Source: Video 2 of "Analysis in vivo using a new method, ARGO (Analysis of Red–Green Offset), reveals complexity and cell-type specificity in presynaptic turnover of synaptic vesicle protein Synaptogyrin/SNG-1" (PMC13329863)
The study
The authors tag proteins at their own gene in the nematode Caenorhabditis elegans and follow replacement of old by new protein by microscopy. One tagged protein is UNC-11/AP180, an endocytic adaptor found at presynapses and in other tissues. A useful tag must not disturb the protein's function, so whole-animal behaviour is one of the checks.

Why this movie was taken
It shows mixed-stage animals carrying the null allele unc-11(e47), without treatment, on a nematode growth media (NGM) agar plate; the paper's methods say plates are seeded with E. coli OP50. It is a comparison for companion movies of wild-type N2 and of worms with ARGO-tagged UNC-11. Single panel, low-magnification view of whole animals; no fluorescent marker is shown. The scale bar is labelled only "200pixel"; physical scale, frame interval and duration are not stated.

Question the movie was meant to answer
How do animals lacking unc-11 function move and hold their bodies when left undisturbed on a plate?

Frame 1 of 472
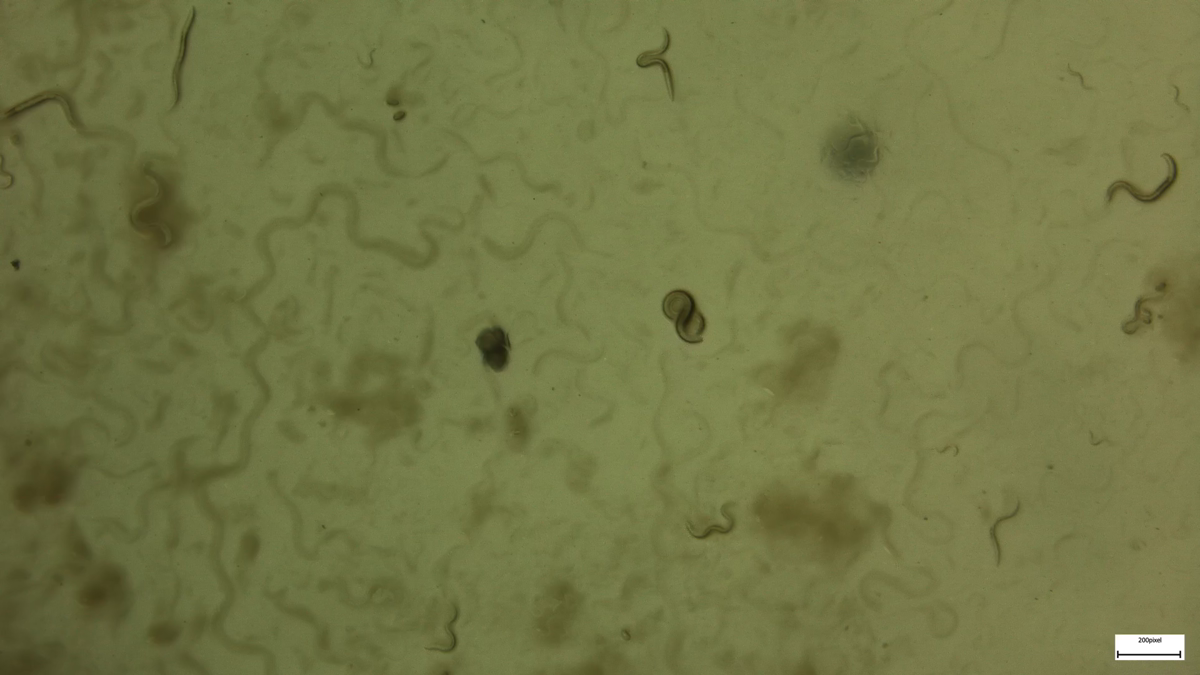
These nematodes move by passing a bending wave along the body: cholinergic motor neurons contract the muscle on one side while GABAergic motor neurons relax the opposite side. Sustaining that alternation requires synapses to keep recycling their vesicles. Work on other preparations shows that UNC-11/AP180 helps assemble clathrin coats and retrieves the vesicle fusion protein synaptobrevin from the plasma membrane; without it, synaptobrevin spreads along axons, vesicles become enlarged and transmission weakens. The movie asks how that loss shows in whole, undisturbed animals, setting the severe end of the scale against which tagged UNC-11 is judged.

At the outset, posture varies widely among these mutants. The animal near the centre is wound into a tight figure-of-eight, its body pressed against itself, and another near the upper edge is folded sharply. Such deep bends would suit poorly balanced dorsal and ventral muscle drive, though a turning wild-type worm can briefly look similar. Others hold shallower curves, so wave-like bending is not abolished. Worms of several sizes show that the null population survives and grows. Sinuous tracks in the surface record earlier crawling, probably by these worms, but one frame cannot show how fast, or whether, any animal is moving now.

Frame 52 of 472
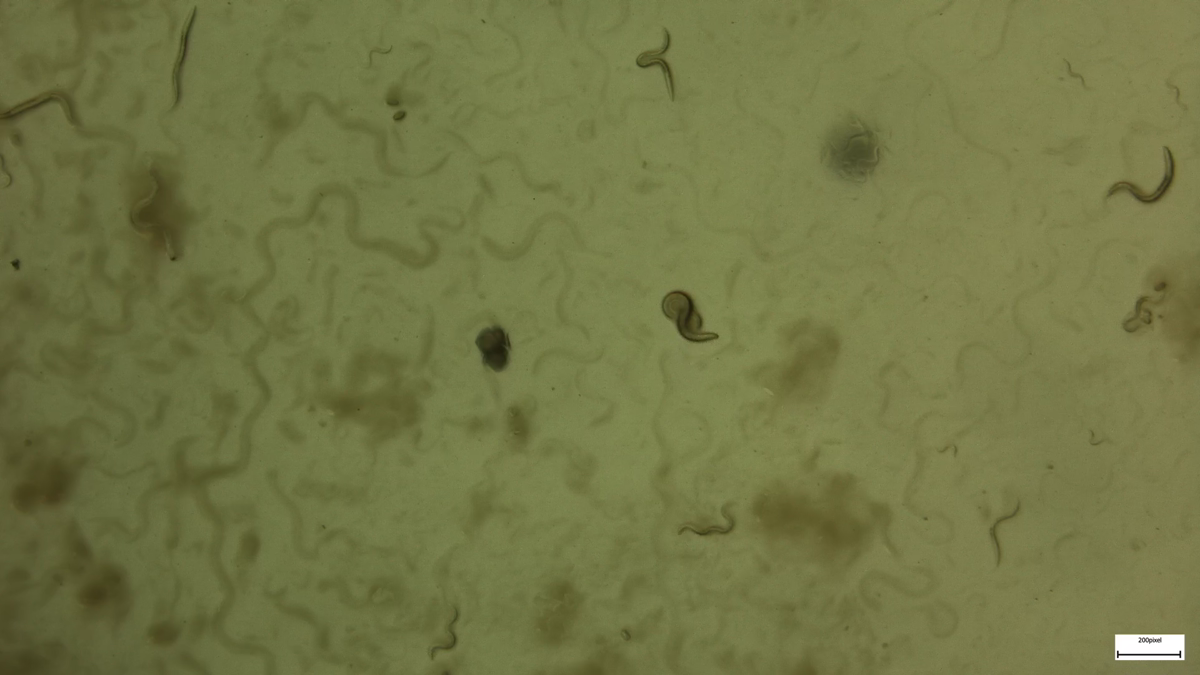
The mutants can still contract and relax muscle, but here they do it locally, and little of it becomes travel. The coiled animal swings one free end, probably the head given its blunt tip, out of the coil. The end stays tucked at first, then comes out quite abruptly and reaches away from the body, while the rounded loop behind it holds its shape and place. Worms control the head and neck through motor neurons of the nerve ring, partly separately from the ventral cord neurons that drive the body, so the head may be exploring while the body wave fails to follow. An ordinary pause or slow turn remains possible, since the interval's duration is unknown.

Below it, a smaller worm straightens and extends its far end, and the large worm near the right edge opens its hooked bend. The sharply folded animal near the upper edge barely changes. Neuromuscular transmission is therefore not abolished, which fits weakened rather than absent vesicle recycling.

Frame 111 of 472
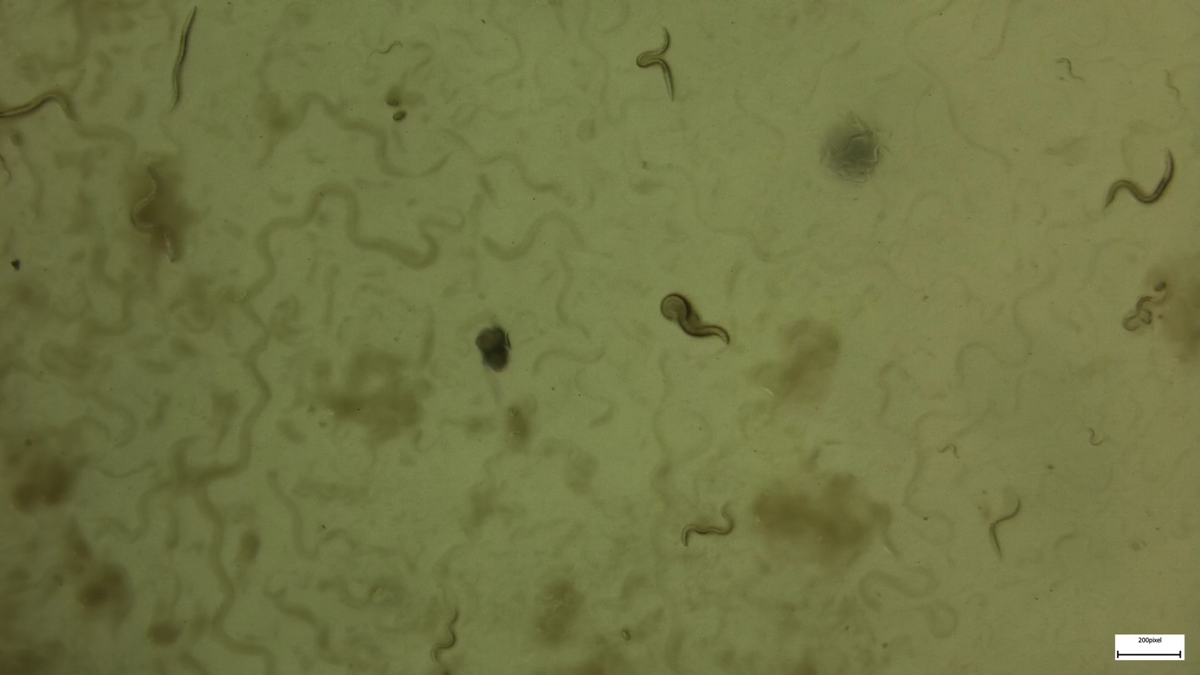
The coiled mutant can drive muscle on both sides of its probable head, so this part of the body has not lost dorsal-ventral alternation. The free end curls into a hook toward one side and stays hooked for a while, then swings back more quickly and finishes bent the other way. Because worms crawl lying on their side, these are dorsal and ventral bends. The free stretch now forms a shallow S and is almost a body width longer, while the second lobe of the coil shrinks. The rear body is therefore being drawn along behind the head, although the rounded loop still stays in place.

Any imbalance in muscle drive is therefore not a fixed one-sided paralysis, at least anteriorly. The bending wave does reach far enough back to pull body out of the coil, but slowly. Weakened transmission could make it slow, though foraging during a pause could look the same.

The large worm near the right edge lowers its tapered, tail-like end into a more S-like wave and begins to slip backward. The smaller worm below the coil hooks one tip. The sharply folded animal remains almost still, so activity differs widely among these mutants.

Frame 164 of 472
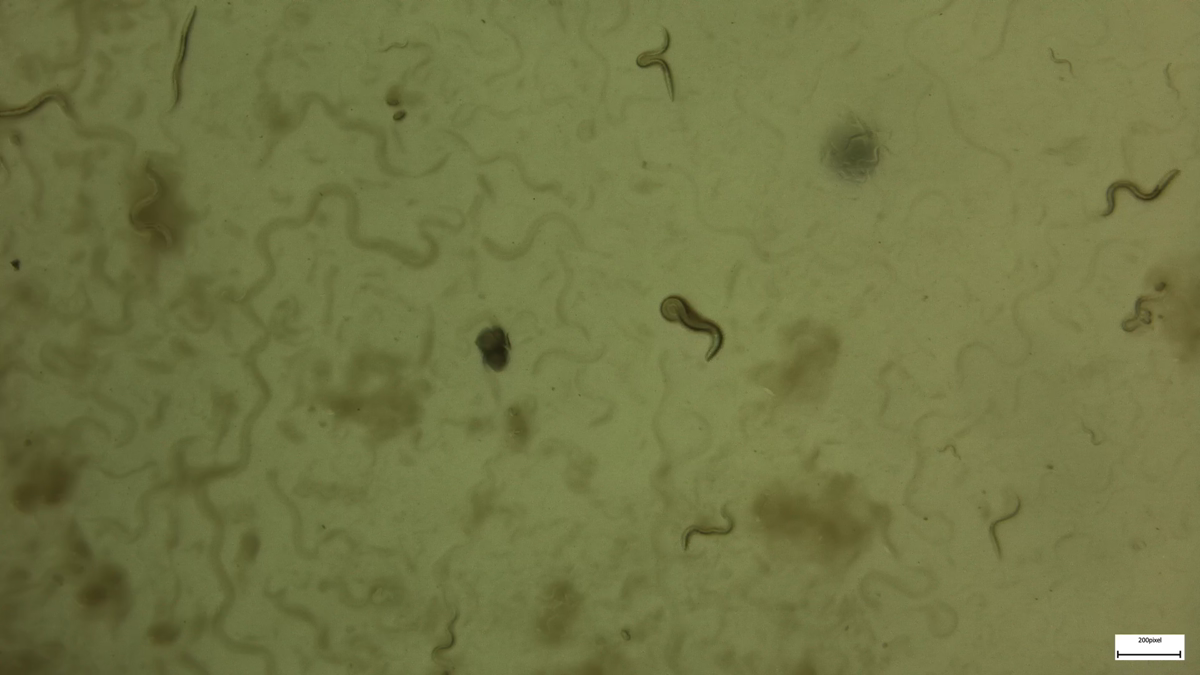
The coiled mutant now passes a bend back along its free end and slides forward through it, so its motor circuit propagates a bend as well as flexing the tip. The probable head first hooks farther toward the side it had just turned to. The bend then sits farther behind the tip, while the stretch ahead of it straightens and swings round. The crest of the bend stays nearly fixed on the agar as body feeds past it, and the free stretch gains most of a body width. Head-to-tail propagation with a fixed bend is how a worm crawls forward. The change is gradual, without the abrupt release seen earlier.

The second lobe flattens against the neck of the loop as the rear is drawn in, while the loop's outer edge hardly moves. The wave therefore does engage the tightly bent rear, but the gain is small. Weak transmission could limit it, though drag within the coil may contribute.

The large worm near the right edge backs up by about a body width: its tail-like end extends rearward while its other end flattens and draws in. This worm can therefore also run its wave in reverse. Below the coil, the smaller worm swings one tip outward and then re-hooks it, while the rest of its body hardly moves. The folded animal remains nearly still.

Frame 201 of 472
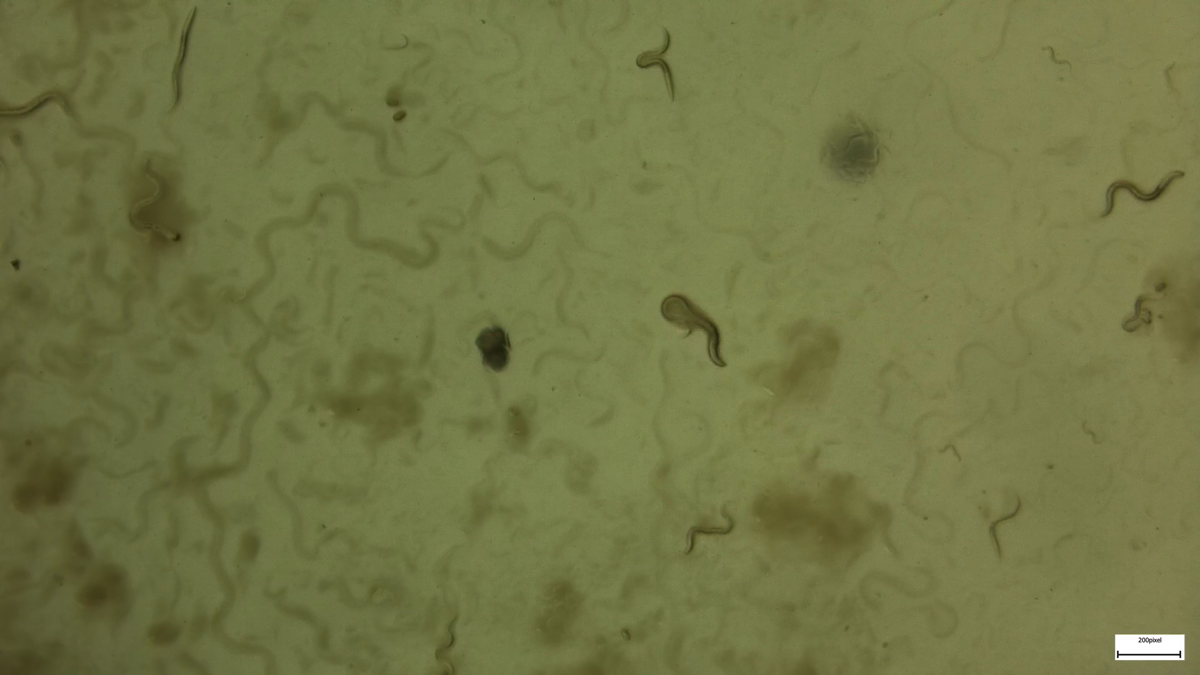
The coiled mutant's rear visibly moves as its head swings across, so motion is no longer confined to the front. The probable head first tightens its hook slightly, then unbends steadily and swings out the opposite way, turning the free stretch into a shallow S. Midway through the swing, over about ten frames, a thin, pointed tip slips out from beneath the neck of the loop and then stays beside it. Its fine taper identifies it as the tail, which supports the blunt free end as the head.

The tail may be bending out under its own muscles, or springing free as the body slides through the coil. Either way, the rear is neither paralysed nor locked, although the loop's outer edge stays in place and the free stretch gains only about a third of a body width. Weak transmission could make this movement too slow or too small to carry the animal far.

The smaller worm below relaxes its hooked tip, and the large worm near the right edge stops backing and bends its head end; neither travels appreciably. The folded animal stays nearly still.

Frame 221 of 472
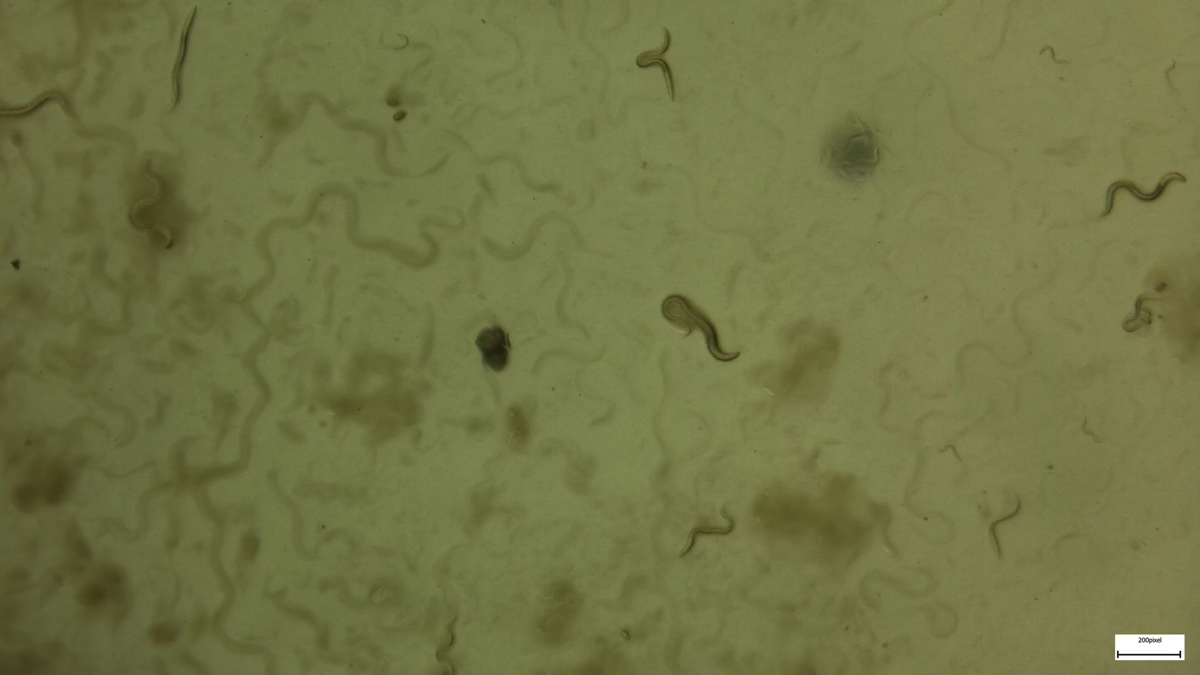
The coiled mutant completes another head swing, contracting muscle on the side opposite its earlier hook. The probable head sweeps round mainly in the first two-thirds of the interval, then holds a firm hook with only small further adjustment. The bend behind it flattens, and the free stretch again carries two opposing curves. This repeats the alternation seen before, supporting a head circuit that still oscillates and weakening any case for fixed one-sided drive.

The rear also changes: the body lining the loop is rearranged and the section leading to the pointed tail bows outward, while the tail tip itself stays beside the neck. Either local muscle contraction or sliding within the coil could do this. The free stretch gains nearly half a body width while the loop's outer edge hardly moves, which favours sliding: body is being drawn out of the coil. The swing is therefore accompanied by a little forward progress, although straightening may supply part of it.

The smaller worm below straightens its lower tip slightly, and the large worm near the right edge bends its head end without travelling. The folded animal remains still.

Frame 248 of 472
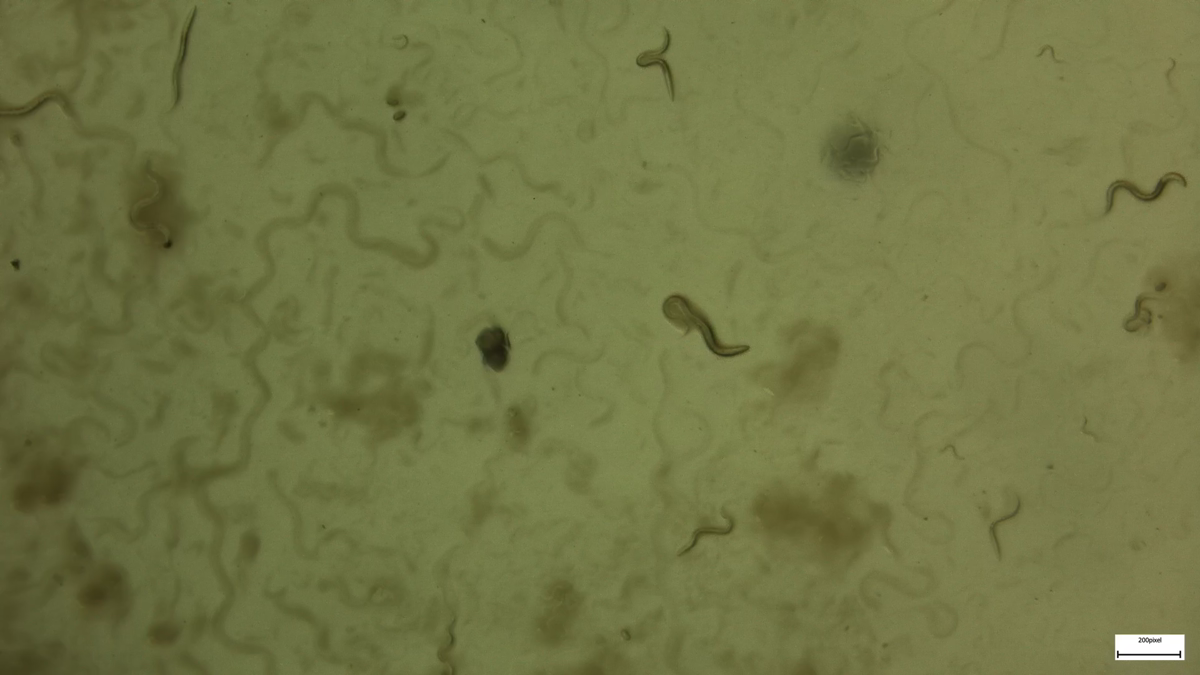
The coiled mutant's head circuit now cycles within one side rather than alternating fully. The probable head relaxes almost straight, contracts again toward the same side into a deeper hook, holds it briefly, then unbends to point forward, without crossing to the opposite side. Release and re-bending on one side may be small foraging movements superimposed on a slower body bend. Uneven drive to dorsal and ventral muscle is also possible, but the earlier full swings argue against a fixed bias.

Behind the tip, a bend remains as the stretch ahead straightens, resembling the backward spread seen before. The tail tip still lies beside the neck of the loop and the section leading to it bows less, so the rear adjusts slightly. The loop keeps its place and the free stretch gains only about a third of a body width, so muscle activity continues with little crawling.

The large worm near the right edge does much the same at its head end: it releases its bend, then hooks more deeply toward the same side, without travelling. Near the upper edge, a larva that had been creeping curls its front end back alongside its body. The smaller worm below makes only slight adjustments, and the folded animal does not move.

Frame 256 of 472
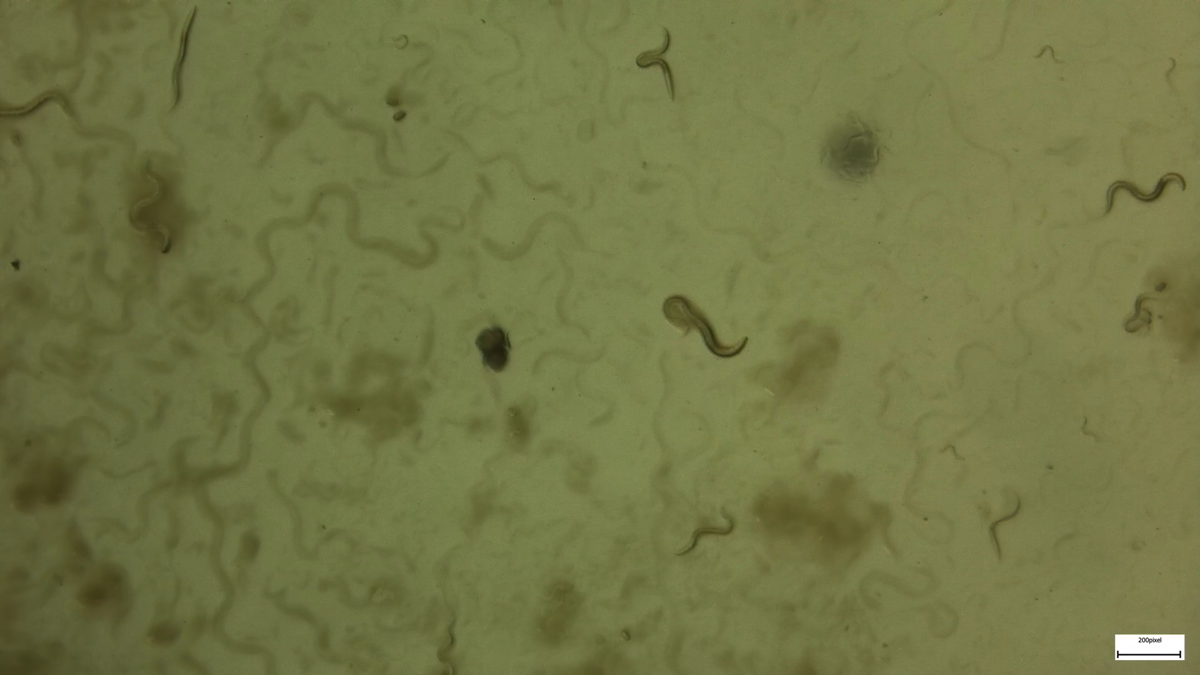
The coiled mutant's head circuit fires again toward the side it had just relaxed from, so the one-sided cycle continues. The probable head points forward at first, curls up quickly in the first half of the interval, then holds the curve almost unchanged. Its nerve-ring motor neurons can therefore still drive a brisk contraction and keep it up briefly, which argues that transmission in this null is reduced rather than blocked.

The new curl has the same concave side as the bend already behind it, and the two merge into one longer arc. Forward crawling needs opposite bends to follow one another, so repeated contraction on one side adds no new half-wave to push against the agar. That may help explain why little ground is gained now, although ordinary foraging during a pause would look similar.

The loop and tail tip barely change, so this contraction is confined to the front. The large worm near the right edge tightens its head hook slightly; the other larger worms show no clear movement over this short interval.

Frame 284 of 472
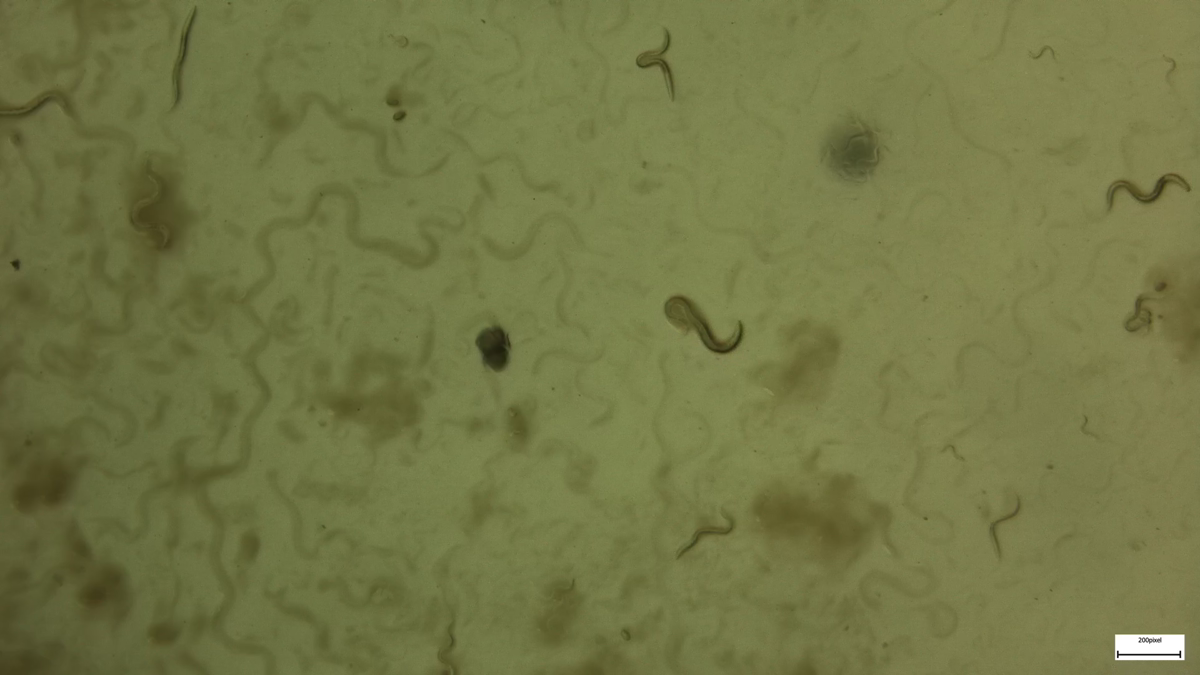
The coiled mutant's head circuit keeps cycling on the same side, and the bend behind the tip deepens. The probable head first tightens into a hook, then relaxes until its front stretch points almost straight outward, and finally contracts again, without crossing to the opposite side. While the front straightens, the bend persists farther back, so relaxation is local to the tip. When the head re-contracts, it joins that bend into a deep, U-shaped arc.

Neck and anterior body muscle on that side therefore probably stay active while the head superimposes smaller, faster movements. A slow forward wave could produce this, but so could prolonged drive to one side, and this stretch alone cannot distinguish them. Repeated contraction without fading also argues against rapid synaptic exhaustion at this pace. The free stretch hardly lengthens, so advance is slow while no new half-wave is added.

The tail tip becomes less distinct beside the loop, perhaps drawn in, but the loop barely moves. Near the upper edge, the curled larva closes its body into a small loop with its head end emerging, so tight coiling here is not confined to the large animal; it looks like a deep turn. The smaller worm below straightens its lower tip, and the large worm near the right edge relaxes its head hook; neither travels appreciably.

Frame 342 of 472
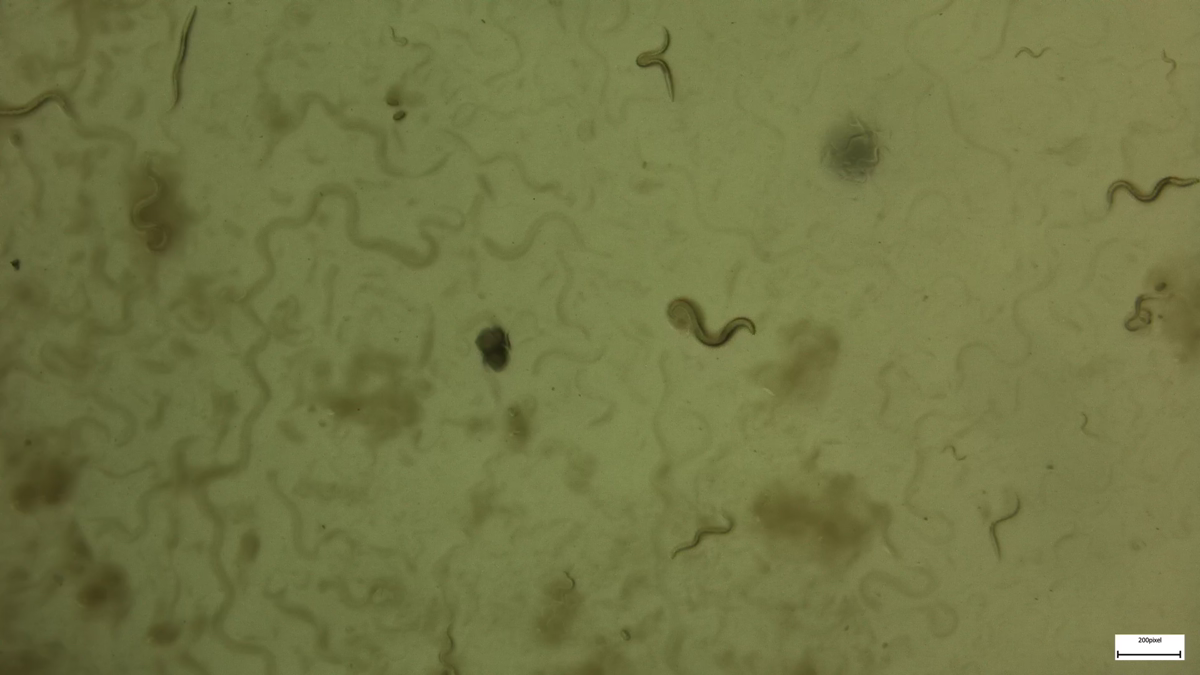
The coiled mutant's head circuit breaks out of its one-sided cycle and starts a new half-wave. The probable head first tightens its old hook once more, then releases it, swings outward and crosses to the opposite side, ending in a firm hook there. The earlier U-shaped bend persists behind it, so loop, middle and head now carry successive alternating bends. This favours a slow, intermittently stalled forward wave over prolonged drive to one side.

The middle bend also opens somewhat and shifts toward the loop by nearly a body width. In efficient crawling the body slides forward through bends that stay nearly fixed on the agar; here the bend moves back while the loop barely advances, so much of this wave is probably lost as slip or small shape change. Weak motor output would fit.

The smaller worm below hooks its lower tip and relaxes into a shallow S, and the large worm near the right edge extends its head end. A tiny worm, probably a larva, near the upper right creeps by about a quarter of its body length, as it has done steadily since the start, showing that slow, sustained travel is possible. The larva near the upper edge drives its head end out of its loop in a new direction. The folded animal stays still.

